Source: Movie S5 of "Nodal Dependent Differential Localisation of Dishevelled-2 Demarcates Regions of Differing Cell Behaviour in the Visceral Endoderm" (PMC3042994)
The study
The authors use time-lapse microscopy and 3D reconstructions of stained mouse embryos to study how cells of the anterior visceral endoderm (AVE) migrate within the visceral endoderm (VE), a simple epithelium on the embryo surface, and how surrounding VE cells behave. They distinguish VE overlying the epiblast (Epi-VE) from VE overlying the extra-embryonic ectoderm (ExE-VE).

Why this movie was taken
It is part of the basic description of VE cells in cultured embryos carrying the Hex-GFP transgene, here late during AVE migration. Single panel, anterior towards the viewer. Grey is transmitted-light DIC, showing apical cell borders; green is Hex-GFP, marking AVE cells. Coloured outlines were drawn by hand to follow selected cells; individual colours have no stated meaning, and some are used for more than one cell. The Epi-VE/ExE-VE border is not labelled. Confocal, five focal planes, every 15 min; the printed clock reads 3:45 (apparently h:min) in the last frame. The first frame is a text card. Scale bar 50 µm.

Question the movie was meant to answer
How do the shapes, positions and contacts of VE cells in different regions behave over time during AVE migration?

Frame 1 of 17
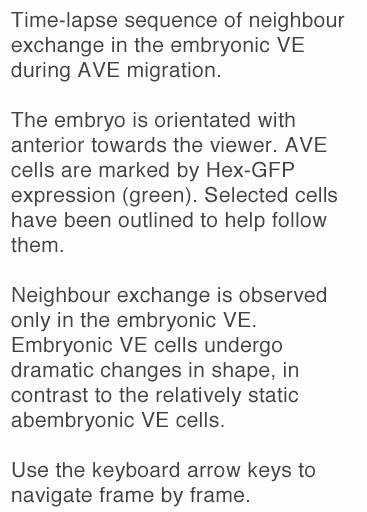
The mouse visceral endoderm is a single-layered epithelium that wraps the egg-cylinder embryo, covering the epiblast in one region and the extra-embryonic ectoderm in the other. It is known from other work that AVE cells arise near the distal tip around 5.5 days, migrate within this layer toward the future anterior, and normally halt near the epiblast/extra-embryonic boundary. There they secrete Nodal and Wnt antagonists such as Cer1, Lefty1 and Dkk1, which help confine primitive streak formation to the opposite side and so set the head–tail axis.

The mechanical puzzle is that these cells must travel through a sheet that stays sealed by apical junctions. They could carry the sheet along with them, or cells could exchange neighbours by shortening some contacts and building new ones, probably through actomyosin and cadherin remodelling. Following apical outlines in DIC, with Hex-GFP identifying AVE cells, can separate these possibilities.

No embryo is visible yet, so the state of the tissue cannot be judged. The opening card states the authors' conclusion: embryonic VE cells change shape and exchange neighbours, whereas abembryonic VE cells, presumably the ExE-VE, stay relatively static. The coming frames have to show whether contacts really change, and where.

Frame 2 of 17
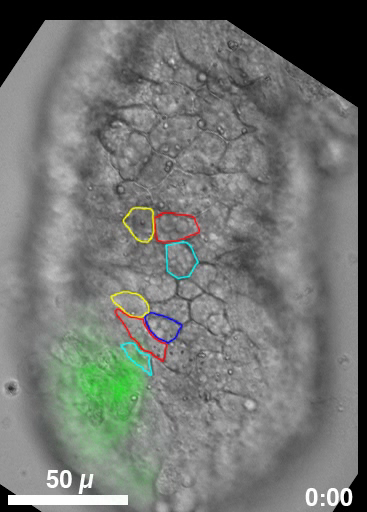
The AVE has already left the distal tip, since most Hex-GFP cells form a cluster part-way up one flank of the embryonic half, with weaker signal trailing back toward the tip. The cluster sits to one side of the face we are viewing, and the steep curvature there blurs individual AVE cells, so its leading edge is only approximate.

This is the starting map of contacts. Just ahead of and beside the AVE, four VE cells are followed. One is drawn out into a thin strip lying between two rounder cells and a narrow cell nearest the Hex-GFP domain. Farther proximally, three followed cells, probably ExE-VE, are compact polygons, and two of them share a straight side-by-side border. The strip-like cell may be under anisotropic tension or squeezed by neighbours, perhaps in mid-rearrangement, but one time point cannot show whether its shape is changing. The test is whether it keeps separating those neighbours.

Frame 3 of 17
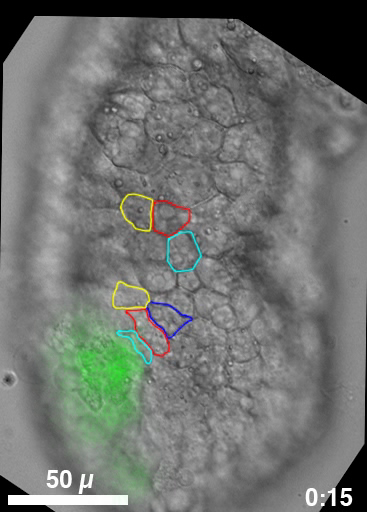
The VE cells beside the AVE are changing shape within 15 minutes while keeping their neighbours. The strip-like cell has shortened and broadened, the cell nearest the Hex-GFP domain has thinned into a sliver, and the rounder cell on the far side has drawn out a pointed corner away from the AVE. The strip-like cell still separates those two. Its contact with the more proximal cell looks shorter, but one interval of hand-traced borders cannot show that a junction is being lost.

This reversal makes a fixed, sustained stretch of the strip-like cell less likely. Cells here are probably trading apical area and length as cortical tension and pushing from neighbours fluctuate, which could precede an exchange.

The presumed ExE-VE trio stays compact, and its side-by-side border persists despite modest changes in outline. The AVE front and most traced cells shift proximally together, so part of this is whole-embryo movement. The front moves slightly farther than they do, by roughly 1–4 µm, which is too little over one interval to show the AVE advancing through the sheet.

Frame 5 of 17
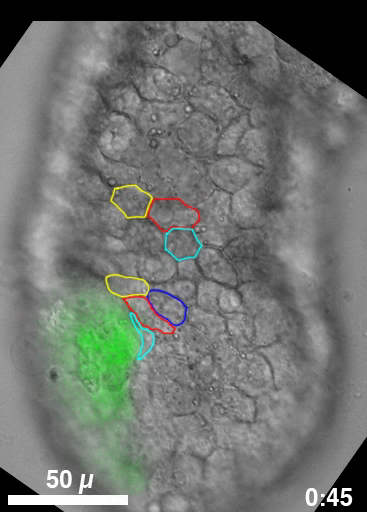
The VE cells beside the AVE keep remodelling without any clear neighbour exchange. The cell nearest the Hex-GFP domain changes most: over 30 minutes it swings from a slanted sliver into a crescent curved around the AVE flank. Its lower end now diverges from the strip-like cell, so their contact appears shorter, a possible early step toward separating. The strip-like cell narrows again while its far neighbour loses its pointed corner and rounds up. The most proximal of the four briefly extends a lobe, then flattens. Such quick reversals suit fluctuating cortical tension.

The Hex-GFP front closes by about 7 µm on that proximal cell and by a similar amount on the presumed ExE-VE trio, while the spacing between those cells hardly changes. The AVE is therefore probably advancing proximally through the sheet, although rolling of its steep flank into view could add to the effect.

The trio is not rigid: one cell widens, its side-by-side border shortens, and its contact with the distal member broadens from near a corner to a full edge. All contacts persist, so "static" there fits neighbours better than outlines.

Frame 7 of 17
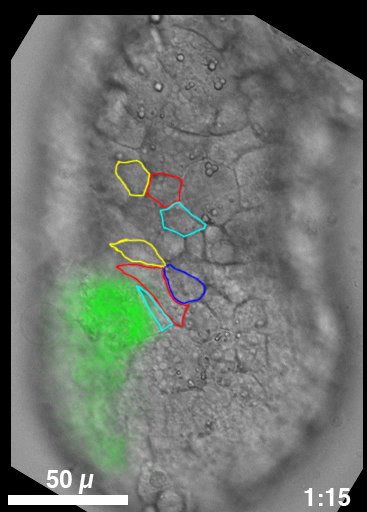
The VE cells beside the AVE stretch sharply, mostly in the last 15 minutes, but the four still keep their neighbours. The strip-like cell lengthens from roughly 25 to nearly 40 µm: one end becomes a point between the AVE front and the most proximal cell, while the other spreads around its far neighbour. The cell on the AVE flank straightens from a crescent into a wedge and lies along the strip-like cell again, so the separation I suggested earlier was not sustained.

These cells may be pulled or squeezed as the adjacent AVE pushes outward, or may be extending actively; outlines cannot distinguish these. The AVE front pauses, holding the ground it had gained on the presumed ExE-VE trio but not closing further on the most proximal cell, which has itself flattened away from it.

The trio also changes outline, one cell narrowing markedly, yet its contacts persist. The focal plane has shifted, so some of that apparent apical shrinkage may not be real.

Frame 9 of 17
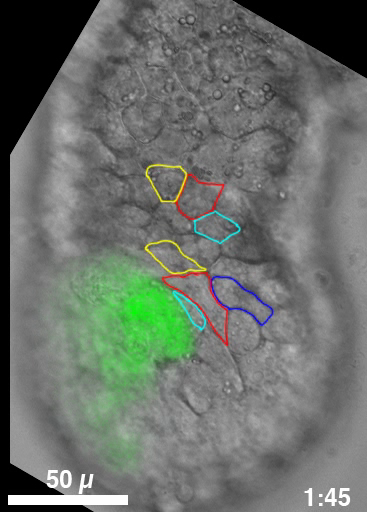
The VE cells beside the AVE keep reshaping, and now the far neighbour of the strip-like cell changes most. Nearly unchanged at 1:30, it stretches from about 20 to 30 µm by 1:45, extending away from the AVE. The strip-like cell no longer curls around its end but tapers to a point, and an untraced cell now lies in the angle between them. The far neighbour had touched the most proximal cell at a corner; a small gap now separates their outlines. That may be an early step in neighbour exchange, but hand tracing cannot settle it. The strip-like cell still separates its two flanking neighbours.

The cell on the AVE flank lengthens and then shortens again, so it has not progressed steadily. This again fits fluctuating tension better than one-way pulling.

The AVE front resumes moving proximally, gaining about 4–8 µm on the presumed ExE-VE trio and slightly less on the most proximal traced cell in 30 minutes, while those cells keep their spacing. This probably reflects migration through the sheet, though the embryo has also rolled, bringing more of the AVE into view, and Hex-GFP has brightened. The trio changes outline while keeping its contacts.

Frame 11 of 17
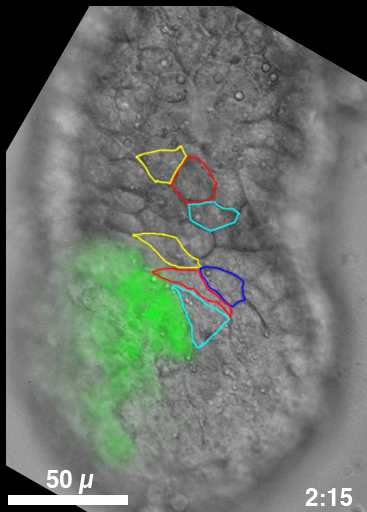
The VE cells beside the AVE redistribute apical area, bringing the strip-like cell's two flanking neighbours close to meeting. The cell on the AVE flank changes little by 2:00, then opens from a sliver into a broad triangle by 2:15, with roughly two- to threefold more outlined area. The strip-like cell meanwhile thins and its distal point retracts, so only a narrow wedge still separates the flank cell from the far neighbour. If that wedge withdraws, those two cells would gain a contact, but no exchange is complete yet.

The flank cell may be relaxing its apical cortex as the strip-like cell contracts or is squeezed; tilt or refocusing could exaggerate the expansion.

The far neighbour shortens back to about 20 µm and meets the most proximal cell at a corner again, so the gap I flagged earlier was transient. That proximal cell stretches along the AVE front, which has come nearly level with it, about 5 µm closer than at 1:45. Against the presumed ExE-VE trio the front has barely moved, so its proximal advance is slowing or has stopped. The trio changes outline modestly and keeps its contacts.

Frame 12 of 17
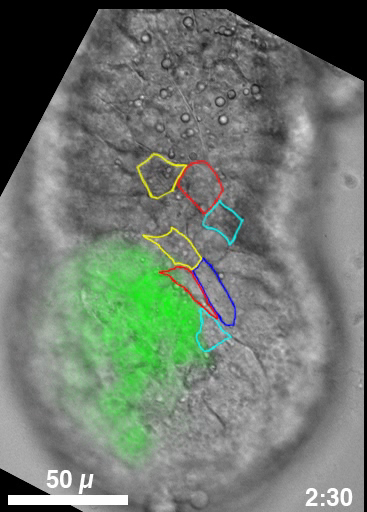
The cell on the AVE flank is giving up its place between the AVE and the strip-like cell, the clearest step toward neighbour exchange so far. Its outlined area roughly halves and its proximal end withdraws, so its contact with the strip-like cell drops from about 25 µm to a few micrometres near that cell's distal tip. The Hex-GFP domain now lies along the exposed side of the strip-like cell, which suggests AVE cells have gained this contact. The far neighbour stretches again to about 30 µm, its distal end nearly reaching the flank cell, but a new junction is not certain.

The flank cell's expansion at 2:15 was therefore transient. It may be contracting its apex or being displaced by AVE cells spreading sideways; the front has not clearly advanced past the most proximal cell.

The presumed ExE-VE trio's contacts shorten but persist. The embryo has rolled and refocused, so part of these changes may be apparent.

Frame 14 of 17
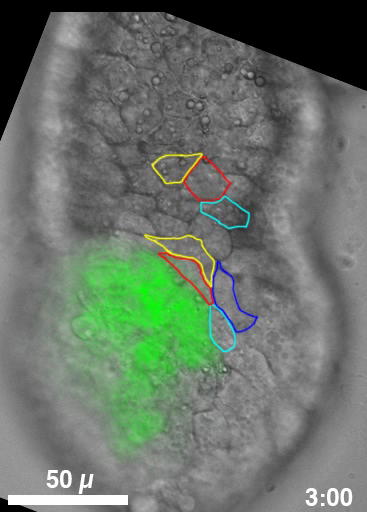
The VE cells beside the AVE now exchange neighbours. The flank cell and the far neighbour, which the strip-like cell had kept apart, share a border of roughly 15 µm by 2:45 and keep it at 3:00, which settles the contact I left uncertain at 2:30. The strip-like cell loses most of its border with the far neighbour, from over 20 µm to under 10, as the most proximal cell sends a tapering extension between them. Its distal end, which at 2:00 still bordered an untraced cell along about 12 µm, no longer reaches that cell. Most of this happens by 2:45, when the strip-like cell also briefly lengthens to about 40 µm along the AVE margin.

Outlines fluctuate, but the new contact holds from one frame to the next, perhaps because actomyosin shortens one junction while cadherin contacts build another. AVE pressure could bias this, though its front makes no proximal advance in this interval. If the remaining strip–far-neighbour border vanishes, the proximal and flank cells should meet.

The presumed ExE-VE trio flattens and its distal contact widens again, but no neighbours are lost.

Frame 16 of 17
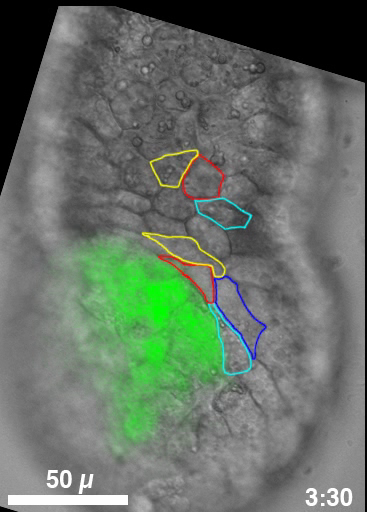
The VE cells beside the AVE are consolidating their neighbour exchange. The new flank–far-neighbour junction grows steadily, from about 15 µm at 3:00 to 20 at 3:15 and 25 at 3:30, as both cells lengthen side by side along the AVE margin. This steady growth contrasts with the earlier back-and-forth shape changes, probably because cadherin adhesion and actomyosin are stabilising and extending the contact.

The proximal cell does not go on to meet the flank cell, as I had suggested it might. By 3:15 it withdraws its wedge from between the strip-like cell and far neighbour, and those two recover some border, to roughly 10–14 µm, so their earlier loss of contact was partly reversible. The proximal cell instead caps the strip-like cell and keeps a short contact with the far neighbour's proximal end.

The AVE makes no further proximal progress, but its lateral edge moves about 5 µm sideways relative to the presumed ExE-VE trio. AVE cells are known to turn and spread along the boundary once they reach it (PMC3274502), so sideways pressure could align the cells along its flank, although embryo rolling may contribute and the cells may elongate themselves. The trio adjusts its outlines slightly and keeps its contacts.

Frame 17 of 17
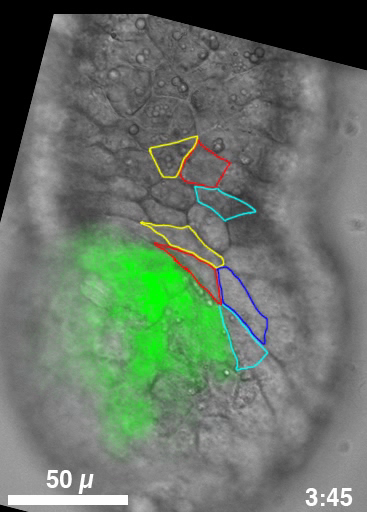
The VE cells beside the AVE end the movie with their exchange maintained. The flank cell and far neighbour, kept apart at the start by the strip-like cell, still share about 25 µm of border, so this junction has stopped lengthening but has lasted roughly an hour. The strip-like cell lengthens along the AVE margin from about 30 to 37 µm and keeps 10–15 µm of border with the far neighbour. Its once-long contact with the flank cell is now little more than a vertex, so the lasting change is one contact built and another almost lost, probably by coupled actomyosin shortening and cadherin-based assembly.

The Hex-GFP front and most proximal cell shift together, so the AVE makes no visible proximal advance, while its lateral edge gains another 3–4 µm on the traced cells. This fits late migration, when AVE cells are known to stop at the ExE boundary and spread along it (PMC3274502), though rolling could exaggerate the spread. The presumed ExE-VE trio becomes more angular but keeps both contacts, supporting the authors' contrast for neighbours more than for shape, in only seven traced cells.

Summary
The AVE moves within a sealed epithelium, so surrounding VE cells must accommodate it by changing shape or trading contacts. At 0:00 the Hex-GFP cells already form a cluster up one flank of the embryonic half. Over the first 1:45 the AVE front gains roughly 15 µm on both the nearest traced VE cell and three more proximal cells, presumed ExE-VE, with a pause around 1:00–1:15. It then makes no sustained proximal gain, and after 3:00 its lateral edge spreads several micrometres sideways. Until about 2:15, the four traced VE cells beside it stretch, narrow and round up, often reversing within 15–30 minutes, without a lasting change of contacts among the four. At 2:30 the cell on the AVE flank loses most of its border with the strip-like cell, and Hex-GFP signal comes to lie along the exposed side. By 2:45 the flank cell has joined the far neighbour. Their border grows from about 15 to 25 µm by 3:30 and is kept at 3:45. Actomyosin shortening of one junction and cadherin-based assembly of another probably drive this, but neither was imaged. The presumed ExE-VE trio changes outline but keeps its contacts.

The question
The movie answers partly. Beside the AVE, VE cells deform strongly and exchange neighbours: the strip-like cell separates the flank cell and far neighbour at 0:45 and 1:45 (frames 5, 9), but those two share a border at 3:00 and 3:45 (frames 14, 17). The flank cell also shifts distally relative to the strip-like cell. The presumed ExE-VE trio keeps both its contacts throughout, so it is stable in neighbours, though less so in shape. This fits other work, in which F-actin and myosin IIA form cortical rings in Epi-VE but an apical shroud in the static ExE-VE (PMC4216468). Seven hand-traced cells, an unmarked boundary and embryo rolling limit generalisation. The movie cannot show whether AVE cells cause the exchange, nor how individual AVE cells move.

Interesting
First, reversible shape changes precede a contact that then persists. Fluctuating tension might be ratcheted by junction stabilisation. I am fairly sure of the sequence and unsure of the mechanism; imaging myosin and E-cadherin reporters, with acute myosin inhibition, would test it.

Second, the exchange follows the end of the AVE's proximal advance, and the traced neighbours end elongated along its margin. In other embryos, cells ahead of the AVE form a crescent at the ExE boundary, and a model reproduces it by pushing them against the ExE-VE (PMC3274502). In another embryo filmed for this study, non-AVE Epi-VE cells likewise flatten and widen ahead of an advancing AVE. Compression, first from behind and then sideways, could explain the collar here, or the cells could elongate actively. Confidence is moderate, because rolling and Hex-GFP brightening may inflate the apparent advance and spread. Light-sheet tracking of all membranes, plus laser cuts of AVE-margin junctions, could distinguish these.

Third, many proximal VE cells contain round, refractile bodies, conspicuous at 3:00 and 3:45, which seem sparser beside the AVE. Large apical vacuoles and lysosomes are known to be especially prominent in extra-embryonic VE, reflecting its uptake of maternal nutrients (PMC6629654), so these are probably the same organelles, though lipid droplets are possible. Confidence is low because focus differs between regions; dextran uptake, LAMP1 and neutral-lipid staining, with a marked Epi/ExE boundary, would test this.

